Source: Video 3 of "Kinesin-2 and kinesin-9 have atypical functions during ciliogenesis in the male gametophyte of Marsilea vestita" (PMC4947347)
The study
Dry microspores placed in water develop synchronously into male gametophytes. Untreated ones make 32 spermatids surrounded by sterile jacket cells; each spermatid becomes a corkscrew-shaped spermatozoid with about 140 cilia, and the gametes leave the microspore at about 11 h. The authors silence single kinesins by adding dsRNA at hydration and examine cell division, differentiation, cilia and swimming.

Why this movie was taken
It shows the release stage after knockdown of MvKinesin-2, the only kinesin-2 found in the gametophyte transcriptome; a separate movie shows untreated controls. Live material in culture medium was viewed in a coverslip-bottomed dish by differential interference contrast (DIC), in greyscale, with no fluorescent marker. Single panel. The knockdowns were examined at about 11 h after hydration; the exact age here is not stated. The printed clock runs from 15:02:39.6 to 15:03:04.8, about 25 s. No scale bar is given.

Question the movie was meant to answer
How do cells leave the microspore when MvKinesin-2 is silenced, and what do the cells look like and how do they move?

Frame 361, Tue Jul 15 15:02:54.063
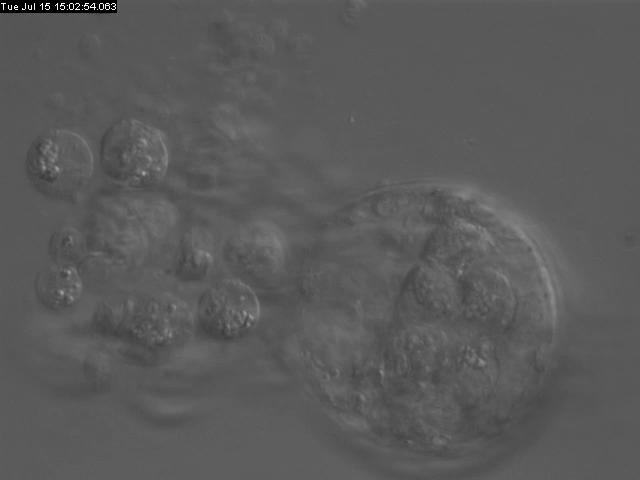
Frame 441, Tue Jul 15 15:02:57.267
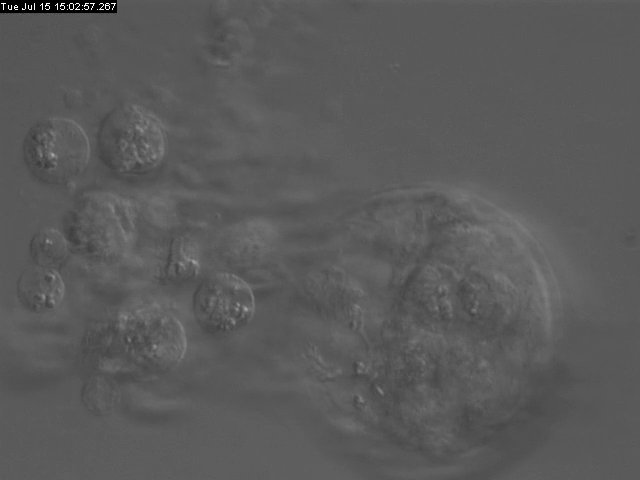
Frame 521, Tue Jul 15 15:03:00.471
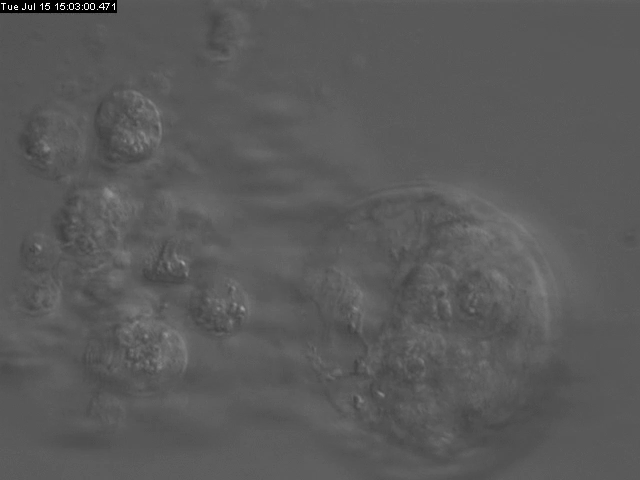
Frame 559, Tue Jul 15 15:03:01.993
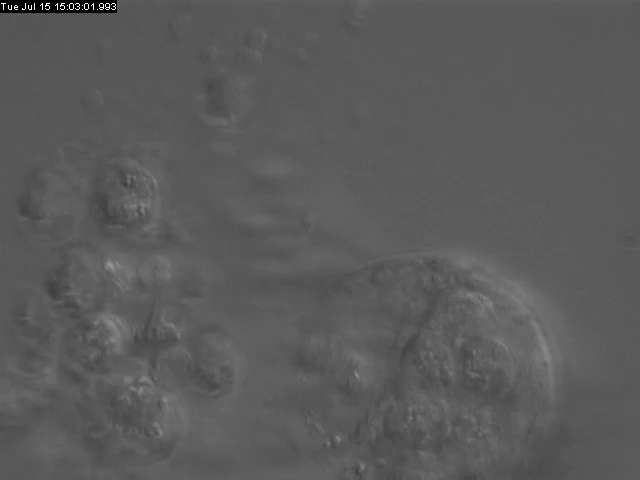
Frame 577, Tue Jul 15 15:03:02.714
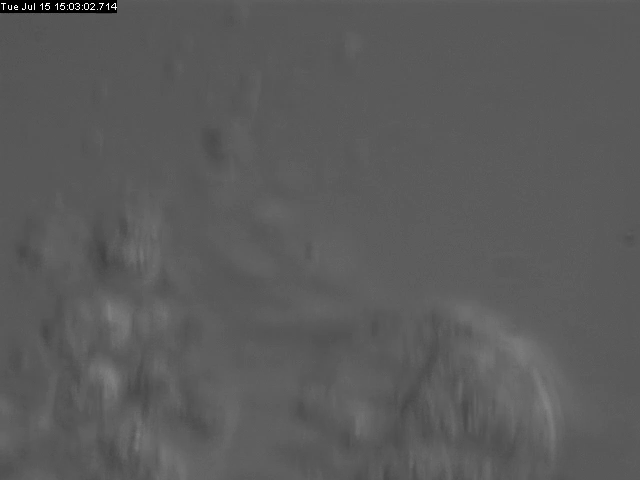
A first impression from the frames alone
A ribbed arc with a thin trailing thread sits in the outlet region and stays put. Seen: whenever the deep focal plane is in view (frames 377, 413 and 431-539), a short arc with closely spaced ribs lies near the outlet. A thin line runs from it deeper into the spore, toward the lower contents. It keeps its place and form for at least 4 s (431-539), and it is lost at 395 when focus shifts. The notes do not describe it. Established: a normal spermatozoid carries a ribbon-like coil with many cilia. Inference: this may be a coiled gamete, or a coil stripped of its cytoplasm, stranded in the exit and not beating. It could help explain why discharge stalls and would be another coil formed despite the knockdown. A torn jacket wall or a folded membrane is the main alternative.

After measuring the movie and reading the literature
Ribbed scrap in one emptied fern spore
In one water-fern spore lacking a motor protein, a nearly still, ribbed object on a thin strand stays near the opening after cells leave; it is more likely leftover wall or membrane than a stranded sperm, but its identity is untested.

The tests that would settle this cannot be run here: there is no stain for wall, tubulin or DNA, and none of five other movies opened gives a usable view of an emptied control spore. What follows rests on one spore.

When a Marsilea spore opens, its gametes should leave in two clusters of 16. After MvKinesin-2 silencing the paper reports cells leaving singly, often oversized and with several coils. The first reader noticed something left behind and suggested a stranded coil that might help stall the exit.

The object is real in 1 of 1 spores. It is a ribbed, dome-shaped patch of about 55 x 45 px in a spore about 280 px wide, with a bright rim and knot and a thread of about 40 px to the retained material. It lasts about 10 s, through a dip in focus at 395 and a stage shift, and keeps its place relative to the contents to about 3 px.

Its nature is less clear. Its ribs are about 7 px apart, against 4 px for the one free ladder measured well in this movie, which weighs against that fine type of coil. Yet they are more regular than ordinary retained material (CV 0.28-0.36 against 0.40-0.47), which weighs against mere crumpling. The wide turns of a cone-shaped coil in Video 4 are also coarse, though the magnification may differ.

Movement is low but not shown to be absent. The arc flickers more than all 300 patches of retained contents in two of three windows, and is at the 92nd percentile in the third. Flicker rises generally towards the moving cells outside, and areas above or below the arc reach similar levels, so the outlet can account for most of this. The ribs stay below the two ladders tested (0.62 against 1.08; 0.46 against 1.41). Weak or fast beating at low contrast is not excluded.

I favour a collapsed remnant of wall or membrane (about 0.55), with a stranded coil at about 0.25. Fig. 6 shows jacket-like cells at the open end and strands between clusters in controls, so such scraps may be ordinary in release. That the object stalls discharge is untested; no cell is seen pressing on it.

Fig. 4c-2 appears by eye to show the same spore and object, unlabelled. The passages read do not discuss it, and five searches found no paper on such residue. The observation is confirmed, its identity cannot be told from this movie, and one scrap in one spore has low interest.

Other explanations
1. Stranded coil or gamete with little or no beating (about 0.25). FOR: regular ribs, dome shape, bright edge; wide turns of the cone-shaped coil in Video 4 are 6-16 px apart, though magnification there is uncertain; coil-bearing cells are present in this movie (at least 2 cells with ladders and 1 conical body). AGAINST: coarser than the one ladder measured well; no cilia; flicker below the 2 ladders tested. Weak or fast movement is not excluded: kept frames are 80 ms apart and the object has low contrast.
2. Overlap of blurred features at different depths read as ribs (about 0.15). FOR: contrast near that of surrounding material; pattern changes with focus. AGAINST: outline, knot and thread return after the stage shift.
3. Other debris (about 0.05).
4. Noise or compression as the whole object: rejected, since it moves with the stage and persists.
5. A plug that stalls discharge: untested as a cause; the object is about one fifth of spore width and no cell is seen pressing on it.

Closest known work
Nearest opened: PMC4947347 (the source). Same: probably the same spore in Fig. 4c-2, exit as individuals, cells with several coils. What is left as new: only the unlabelled object in 1 spore, of unknown nature. PMC13338035 (Ceratopteris antheridium lineage) and PMC3205038 (Marsilea stored mRNA) were seen only as search openings, not opened; nothing on residues there. Five searches found no paper on residue left at spermatozoid release; older fern ultrastructure work is largely outside this search.

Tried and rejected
Random-line autocorrelation did not separate even known ladders, so not used. My earlier statement that the arc does not flicker more than static contents was wrong for two of three windows and is corrected; a position check then showed a gradient towards the outlet. My earlier typical gap of 8-9 px is replaced by 7.0-7.4 px from more lines. The second ladder (425-437) was too noisy for spacing. Micrometre scaling: no bar in the movie and uncertain magnification across movies. Residue in controls: no emptied control spore in usable view.

